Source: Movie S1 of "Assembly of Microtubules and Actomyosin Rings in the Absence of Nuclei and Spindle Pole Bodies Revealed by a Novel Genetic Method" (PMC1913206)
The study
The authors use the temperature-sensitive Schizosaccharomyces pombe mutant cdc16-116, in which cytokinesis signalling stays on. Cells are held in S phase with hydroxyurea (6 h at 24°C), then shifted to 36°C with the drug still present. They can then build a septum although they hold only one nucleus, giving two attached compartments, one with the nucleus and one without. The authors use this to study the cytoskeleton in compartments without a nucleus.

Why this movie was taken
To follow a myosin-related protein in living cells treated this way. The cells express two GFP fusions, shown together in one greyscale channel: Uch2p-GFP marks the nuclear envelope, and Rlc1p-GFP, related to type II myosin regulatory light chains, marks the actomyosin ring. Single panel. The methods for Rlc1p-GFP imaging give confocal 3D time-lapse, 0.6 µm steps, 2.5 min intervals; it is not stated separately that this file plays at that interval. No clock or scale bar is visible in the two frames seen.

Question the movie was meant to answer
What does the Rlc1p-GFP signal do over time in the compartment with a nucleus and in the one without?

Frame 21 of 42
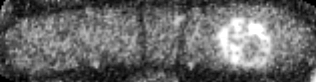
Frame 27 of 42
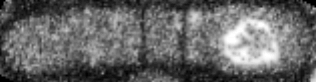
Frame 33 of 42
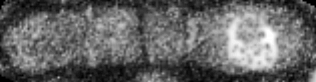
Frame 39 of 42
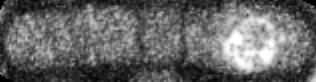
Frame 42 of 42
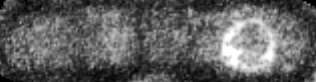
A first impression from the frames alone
A ring in the anucleate compartment holds full width while the ring started alongside it on the nucleated side closes. Seen: Rlc1p-GFP marks two opposite cortical points from about frame 17, at the same position along the cell, and their separation does not shrink to the end. The nucleated side's second ring starts at frames 18 to 24, is short by frames 32 to 34 and is nearly gone by frame 39. Established: closing needs actomyosin tension plus septum synthesis under SIN control, and SIN proteins load on the spindle pole body, which stays with the nucleus. Inference: myosin recruitment and ring maintenance need less local signalling than constriction, so the anucleate ring is assembled and held but not released. The long stable hold, rather than collapse or sliding, is the notable part. This is probably the result the movie was made to show, so it is less likely to be new.

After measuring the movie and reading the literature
Division ring without a nucleus never closes
In two filmed yeast cells, the part without a nucleus builds a division ring that stays at full width while rings in the part with the nucleus close in about half an hour; the source paper already reports this.

When a fission yeast cell with runaway cytokinesis signalling walls off a part without a nucleus, can that part divide again? The first reader saw a myosin ring there that stays open while one begun at about the same time on the nucleate side closes. The observation holds: 2 of 2 anucleate rings (Movies S1 and S2) did not narrow, and 4 of 4 nucleate-side rings in the same cells did.

In S1 the left compartment is blank until about frame 14. From frame 17 two cortical Rlc1p-GFP spots, at first joined by a faint line, stand mostly 5-15 standard deviations above the rest of the compartment. Ring width changes by +0.23 px per frame (CI 0.11 to 0.36), against -3.9 and -3.1 for the two nucleate-side rings. Changing the cut-off or using separate time windows does not alter this, and blank lines give erratic widths. The second nucleate ring starts slightly later and is a short remnant by frames 35-37. S2 repeats the contrast over about 15 frames; S3 cannot test it.

Several measurements speak against a full 'hold'. The ring face and lower end fade, and signal falls by more than half in frames 40-42. I therefore limit the claim to full width for about 55 min, followed by probable disassembly without closure. Only single images are available, so completeness of the ring cannot be shown here, though the authors show F-actin rings in fixed anucleate compartments.

The cause is untested. Loss of a sustained input from the nucleus or spindle pole body is likely: Pcp1p is absent there and FRAP shows the compartments sealed. But no SIN component was imaged, and Sid2p lingers at the cortex in this mutant, so low myosin, no new protein or poor wall supply remain possible.

It is not new. The paper says anucleate rings are weaker, fail to constrict and disassemble. Figure 4b is this very cell, panel by panel, with the anucleate ring marked at 40 min (frame 17) and no constriction in about 60 min. All that can be added is the width measurement and that this one ring outlasts the 20-50 min given in the text while agreeing with the legend. Searches found nothing closer. I score it low: a correct observation, already the movie's stated result.

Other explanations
1. Weak or incomplete ring (about 20%; can coexist with the main reading). For: summed signal about 70% of ring 1 (1474 vs 2059); ring face fades; paper calls these rings less intense. Against: both ends persist over 20 frames; ring 2 has an even lower sum (783) and still closes, though its background is biased by the septum.
2. Loss of short-lived proteins or wall supply without transcription (about 12%). For: no nucleus. Against: nothing; untested.
3. Delay only, closing after filming (under 5%). Against: no narrowing in over 20 frames while ring 2 closed in about 14; signal ends by dimming, and the paper says such rings disassemble. Not excluded for S2, with only 15 frames.
4. Two cortical patches rather than a ring (about 5%). For: late frames show mainly two ends, no z-stack. Against: face signal 15.0±4.0 in frames 19-24; F-actin rings in fixed anucleate compartments (Fig 4a).
5. Artefact (noise, focus, bleaching; under 2%). Against: z mostly 5-15 for 20 frames at one place, blank lines unstable, S2 repeat.

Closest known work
PMC1913206 (source paper, opened in full) is the nearest: same cell, same statement. What is left as new is only a width measurement and one ring slightly outlasting the stated 20-50 min.
PMC2213707 (opened at keyword passages): same markers (Rlc1p-GFP, Uch2p-GFP) and HU-arrested cdc16-116; ring maintenance fails with defective SIN signalling, and Sid2p stays at the cortex in septated cdc16-116 cells. No live anucleate compartment in the passages read.
PMC11708228 (opened at passages): ppc89 mutants form and constrict second rings in one daughter, with anucleate compartments; no non-constricting anucleate ring in those passages.
PMC4425460 (opened at passages): centrifuged nuclei and off-centre rings in S. japonicus; not anucleate compartments.
PMC5863765 (opened, no keyword match). PMC7661037, PMC7814194 (search abstracts only).

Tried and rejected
A possible ring in the middle slice (cut off by the new septum, also anucleate): a patch on the septum's left flank, at top in frames 19-26 and near centre in frames 39-42. It is not a continuous pair of ends and lies beside a moving dark septum, so neither a ring nor closure is claimed; if real, it would be a case against the rule. Brightness comparison with ring 2 is biased by septum and nucleus. The width increase is not read as real expansion. Threshold extents were too noisy for ring 2, so RMS spread was used.

